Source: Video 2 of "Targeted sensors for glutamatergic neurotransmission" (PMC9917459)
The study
The authors fuse the fluorescent glutamate sensor iGluSnFR to AMPA receptor auxiliary proteins (Stargazin, also called γ-2, or γ-8), with the aim of anchoring it at postsynaptic sites. They compare these fusions with the untargeted sensor in cultured rodent neurons.

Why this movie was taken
It records activity without applied stimulation in a bulk culture of rat hippocampal neurons infected with an AAV carrying SnFR-γ2 (iGluSnFR domain, NETO2 transmembrane helix, Stargazin). A companion movie shows untargeted iGluSnFR. Single greyscale panel: the GFP-based sensor signal, which brightens when the sensor binds glutamate outside the cell; sensor inside cells also adds to the background. According to the methods, such cultures were imaged at 16–18 days in vitro, with 488 nm excitation, a ×100 objective and 20 ms exposures, not in TIRF mode. The related figure's traces were collected at 20 Hz; the rate of this 200-frame file is not stated and no clock is printed. Scale bar 5 µm.

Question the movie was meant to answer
Does the sensor's fluorescence change over time in unstimulated neurons, and if so, where, how often and over what area?

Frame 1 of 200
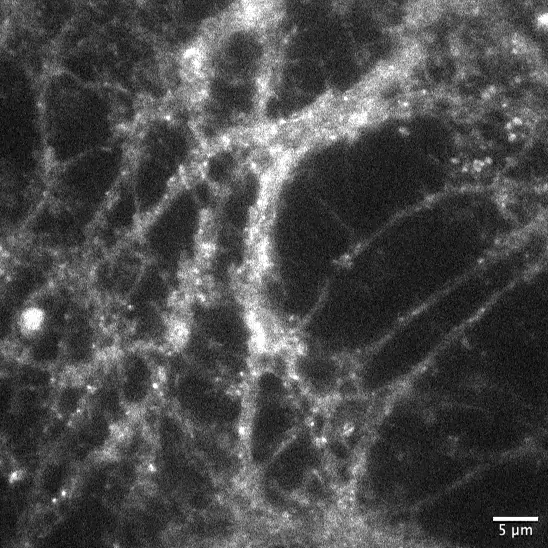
These rat hippocampal neurons have probably had over two weeks to wire themselves into a mature network, in which axons release packets of glutamate onto dendrites and AMPA receptors turn that glutamate into fast depolarisation. Stargazin normally accompanies those receptors, and its tail binds scaffolds such as PSD-95. SnFR-γ2 borrows that anchoring to hold a glutamate-binding domain outside the cell, ideally facing the release site. Released glutamate is diluted and taken up by transporters within milliseconds, so a single-vesicle event should be a brief, micrometre-scale flash, whereas a network burst should light many synapses together. With no stimulus applied, any flash would reflect the culture's own release.

Here, SnFR-γ2 fills a mesh of neurites: a stout, branching trunk about 3 µm wide, probably a dendrite or a bundle of processes, and thin processes crossing cell-free gaps. The sensor is spread along the shafts with brighter puncta on top, so it is not confined to synapses. Some puncta may be postsynaptic clusters, but others, such as the grainy spots beside the trunk, could be sensor in intracellular vesicles. The large, round, very bright body is probably debris or an aggregate. One frame cannot separate abundant sensor from bound glutamate, so this is only the baseline for judging release.

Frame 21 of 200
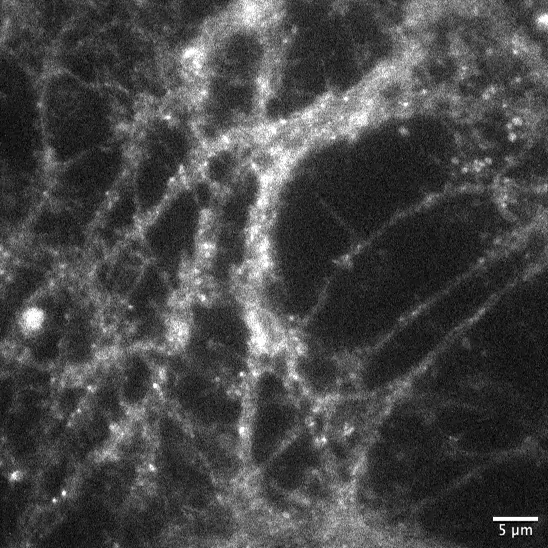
Single sites are already releasing glutamate, although no burst lights many of them together. In the meshwork at the far end of the trunk's oblique arm, close to the grainy spots, SnFR-γ2 brightens by about a quarter at frame 6, has faded by frame 8, and brightens again at the same place at frame 21. In the mesh near the large round body, another site rises about 20% at frame 13 and declines over the next few frames. An abrupt rise in a fixed, sub-micrometre patch, followed by a fall within a few frames, is what local release should give: glutamate binds the sensor, then disperses and is taken up. Each flash is faint on one frame and easily mistaken for grain.

The bright puncta on the trunk and thin neurites and the grainy spots keep their places, so they mostly show where sensor is concentrated. The trunk and its branches also dim slightly and broadly, most likely from sensor bleaching under 488 nm light; a slight focus shift or falling ambient glutamate could contribute.

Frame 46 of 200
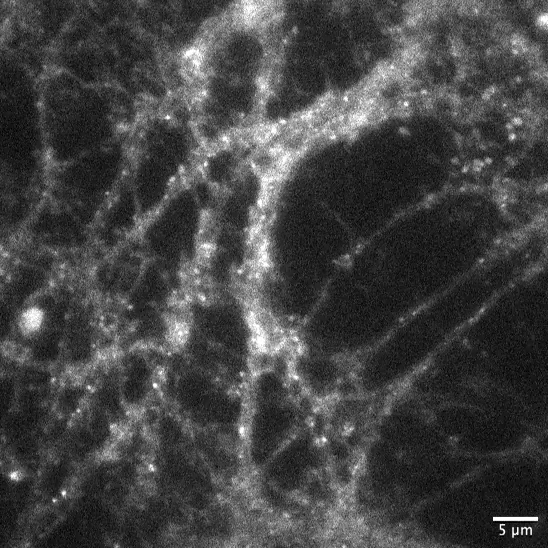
Scattered sites go on releasing glutamate one at a time, and the network still shows no burst. Where a slender neurite joins the trunk's oblique arm, SnFR-γ2 brightens by about 30% at frame 32 over roughly 0.6 µm and is back to its earlier level by about frame 34. One frame later a different patch, far along the same arm, rises by about a quarter. A third site, on a faint process in the mesh well away from the trunk, peaks at frame 22. Each rises within a frame or two and fades over the next two or so; at 20 Hz that is roughly 0.1 s, a time set partly by the sensor. Their scattered timing and places fit independent release at separate synapses.

The puncta on the trunk and the grainy spots beside it hold their places. If the file runs at 20 Hz, this interval is just over a second, long enough for motor-driven cargo at about 1 µm/s to shift visibly, so they are probably anchored clusters or resting endosomes or lysosomes. The trunk is slightly dimmer again, which fits continued bleaching better than a change in glutamate.

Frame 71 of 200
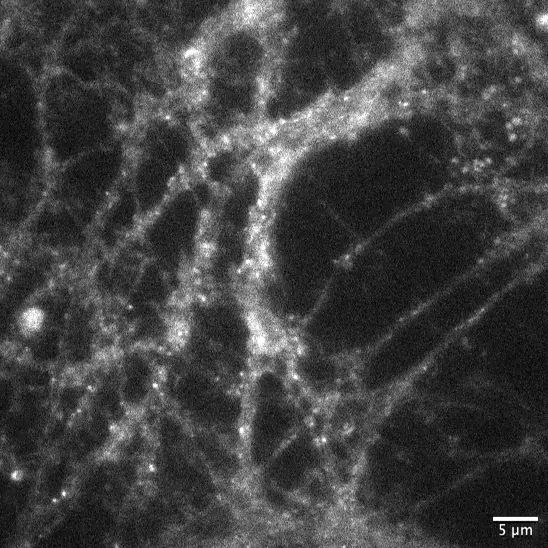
The site where the slender neurite joins the trunk's arm releases glutamate again: SnFR-γ2 there brightens by about a third at frame 57 and has nearly faded a frame or two later, about 25 frames after its previous flash. Recurrence at one fixed spot favours a synapse over noise or a passing vesicle. At frame 71 a second site flashes by nearly 30%, at the edge of the trunk's main stretch facing the neighbouring neurite. A punctum on that neighbouring neurite also flickers up by about 15 to 20% around frames 61 and 66, closer to the grain and so less certain. None of this spreads along the trunk, so release remains local and the network has not burst.

Most puncta along the trunk stay put, as expected of sensor held in clusters or slow-moving organelles. The isolated bright spot below the large round body also stays within about 0.1 µm and keeps a compact shape, more like a tethered vesicle or debris than cargo in transport.

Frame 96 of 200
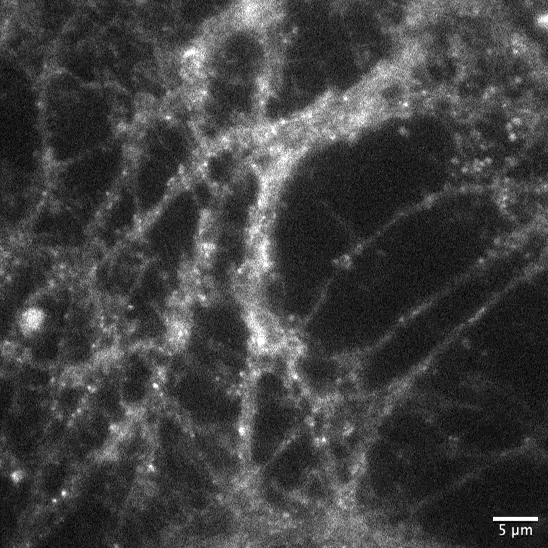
Several separate synapse-sized sites release glutamate in this interval. The clearest is at the margin of the trunk's oblique arm, facing the large cell-free gap: SnFR-γ2 rises by nearly half at frame 89 and fades through about frame 92. Two frames after that peak, a patch on a slender neurite beyond the trunk's fork also brightens by about half. The trunk-edge site that had just flashed at frame 71 does so again at frame 85. Brief flashes also appear on a straight thin neurite across the gap at frame 75 and in the mesh near the large round body at frame 96. Each starts abruptly and declines within a few frames, as expected when glutamate binds the sensor and is then cleared.

Two sites behave differently. In the meshwork near the grainy spots, the signal climbs at frame 72 and stays raised for several frames before falling, perhaps closely spaced releases. A punctum low on the neurite beside the trunk brightens by about 17% at frames 83 and 84, a smaller and less certain event.

The sites peak at different moments and the rest of the trunk stays steady, so this is scattered release rather than a network burst.

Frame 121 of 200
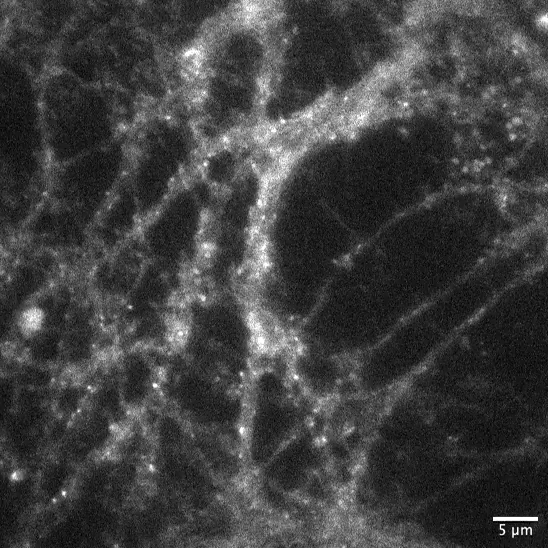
Scattered synapses keep releasing glutamate without recruiting one another. The strongest event is in a tuft of fine processes beside the grainy spots: SnFR-γ2 brightens by over 40% at frame 118, covers about 0.6 µm, and falls most of the way back by the next frame. The site where the slender neurite joins the trunk's arm flashes again at frame 111, at the same spot as at frames 32 and 57, and the faint process in the mesh well away from the trunk repeats at frame 106. A fresh patch on the trunk's arm brightens at frame 101. Such repeats are hard to explain by noise and suggest that some synapses, or small groups of them, release more readily than others.

The punctum on the neurite beside the trunk shows no second clear flash. The punctum at the edge of the small gap by the fork was present from the start and holds nearly constant brightness while the membrane around it slowly dims, so it is a lasting deposit of sensor, not release.

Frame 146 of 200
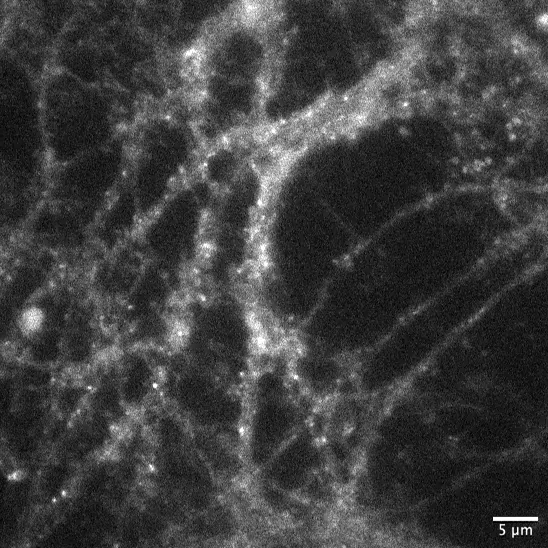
Release is still local and frequent: at least six separate sites flash in this interval. At the margin of the trunk's arm facing the gap, SnFR-γ2 rises nearly 40% at frame 122, repeating the flash at frame 89. The straight thin neurite across the gap repeats at frame 131 and the mesh near the large round body at frame 145, each by about a third. A spot beside the grainy spots brightens by a similar amount at frame 138, and weaker flashes occur on the trunk's arm at frame 126 and on the slender neurite beyond the fork at frame 137. They rise within a frame or two and fade over the next few, at different times, so separate synapses are probably releasing without a burst that synchronises them.

The punctum on the neurite beside the trunk stays within its grain. The punctum by the fork and most of the grainy spots hold steady in place, as expected of anchored clusters or resting endosomes and lysosomes. Sensor in internal compartments would add background without reporting synaptic glutamate, making faint events harder to detect.

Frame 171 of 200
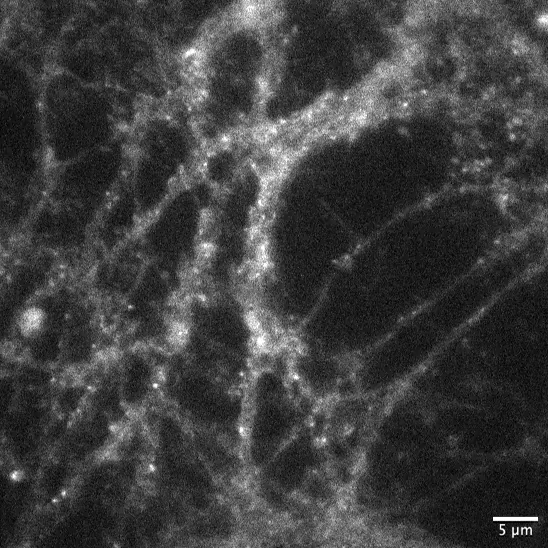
Strong local release continues. In the tuft of fine processes beside the grainy spots, SnFR-γ2 rises by more than half at frame 169, over about 1 µm, then decays over roughly five frames; the same place flashed at frame 118. The junction of the slender neurite with the trunk's arm flashes twice in quick succession, by nearly half at frame 167 and a third at frame 169, as a synapse might when an axon fires a short train, or when two nearby synapses share the spot. The arm margin facing the gap brightens again at frames 147 to 149, its third clear event. These sites stay small and the trunk as a whole does not rise, so no network burst is visible.

The punctum on the neurite beside the trunk shows no clear flash. The trunk changes texture briefly around frame 159, but so does empty background, which points to image compression rather than glutamate. The isolated spot below the large round body goes from elongated to more compact while staying in place, which suits a tethered vesicle or debris turning or shifting in focus better than directed transport.

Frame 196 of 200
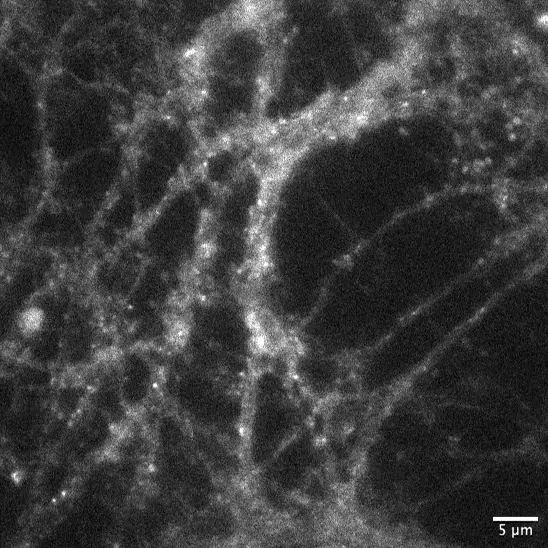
Several synapse-sized sites release again, and the widest differences are between sites, not across the network. On the slender neurite beyond the fork, SnFR-γ2 brightens by about 45% at frame 177 over roughly 0.8 µm and is largely back within a frame or two; a weaker flash came from the same place at frame 137. Beside the thin process that continues from the trunk's lower end, another patch rises by about 40% at frame 191 and fades over the next two or three frames.

The punctum on the lower part of the neurite beside the trunk also brightens, climbing over frames 177 to 179 to about 20% and then falling, and rises again by about 17% at frames 189 to 191. With its flash near frame 83, this favours a real, recurring source, but the rises are smaller and slower than elsewhere, so several small releases or a punctum shifting in focus are both possible. The movie cannot tell action-potential-driven release from spontaneous vesicle fusion.

The isolated spot grows a small lobe that changes position around its edge, so its local flicker is movement, not glutamate. The grainy spots and the punctum by the fork persist as sensor deposits.

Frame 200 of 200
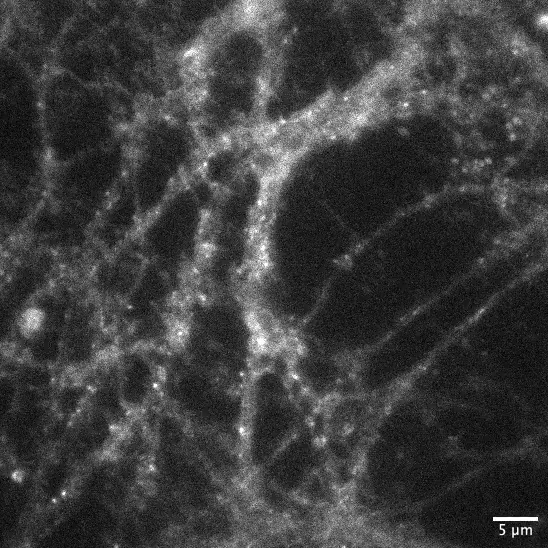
Release goes on to the end: on an outlying thin neurite, well away from the trunk, SnFR-γ2 brightens by roughly a third at frame 198 over about 0.8 µm and is nearly back by frame 200. As with the earlier flashes, the abrupt rise and quick fall fit glutamate reaching the sensor and then clearing. No burst appears, and the punctum on the neurite beside the trunk does not flash in these last frames.

Over the roughly 10 s of the whole movie, assuming 20 Hz, about thirty clear flashes occurred at some twenty sites. An average flash covers about 0.8 µm, brightens by about 30% and halves within little more than a frame. Several sites repeated, while no moment recruited the field. The culture is therefore active but not visibly synchronised. The persistent puncta and grainy spots mostly report where sensor sits, at clusters or inside cells, and that background could still hide weaker release elsewhere.

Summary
In these cultured hippocampal neurons, axons release glutamate onto dendrites. SnFR-γ2 brightens when its outward-facing domain binds that glutamate, and its signal falls as glutamate disperses and is taken up. The sensor coats the dendrite-like trunk and thin neurites, with brighter puncta on top, so its distribution alone does not mark synapses.

Across 200 frames (about 10 s if the file runs at 20 Hz), about thirty clear flashes appear at some twenty sites along the trunk's edges and in the surrounding neurites, from frame 6 to frame 198. They rise abruptly, by about 30% on average and over 50% in the strongest, and fade over a few frames. This probably reports release at many separate synapses. Several sites flash repeatedly. No burst recruits the field. All neurites dim gradually, the trunk by about a fifth overall, most likely from bleaching. Most puncta and grainy spots stay in place, as expected of sensor held in clusters or resting organelles.

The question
Yes: sensor fluorescence changes without stimulation. Where: at small fixed sites scattered over the field, including the margin of the trunk's oblique arm, its junction with a slender neurite, and a tuft of processes beside the grainy spots. How often: about thirty clear flashes in the movie, or about three per second over the field at 20 Hz; a lower threshold gives more, but with more false ones. The margin site flashed near frames 89, 122 and 148, the junction near 32, 57, 111, 167 and 169, and the tuft at 118 and 169. Over what area: about 0.8 µm across on average, from about 0.5 to 1.5 µm. In the companion movie of untargeted iGluSnFR, fewer clear flashes appear and several are broader, up to 2 to 3 µm, but one field of each cannot show that targeting is the cause. The true frame rate is unknown, and the movie cannot show that the sites are synapses or whether action potentials drove release.

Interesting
1. A few sites flashed three to five times in about 10 s (at 20 Hz), whereas spontaneous release is reported at about 0.01–0.02 Hz per synapse [PMC9129874]. Action potentials in an active axon, or several synapses sharing one spot, could explain this; so could a slower frame rate than assumed. Confidence is moderate that the repeats are real, low on the cause. Tetrodotoxin, followed by PSD-95 and vesicular glutamate transporter staining, would test release mode and synaptic identity.

2. Flashes halve in little more than a frame (roughly 60 ms at 20 Hz), much slower than glutamate clears. In other work, iGluSnFR signals often outlast synaptic glutamate 10–100 times [PMC7255799], so the decay probably reflects sensor and diffusion as much as uptake. Faster imaging and transporter block would separate these. Confidence is moderate.

3. The isolated spot below the large round body keeps its place while a small lobe swings around it, producing local brightening that could be mistaken for release. It could be a tethered vesicle or loose debris; confidence is low. A membrane dye and faster imaging would help tell these apart.

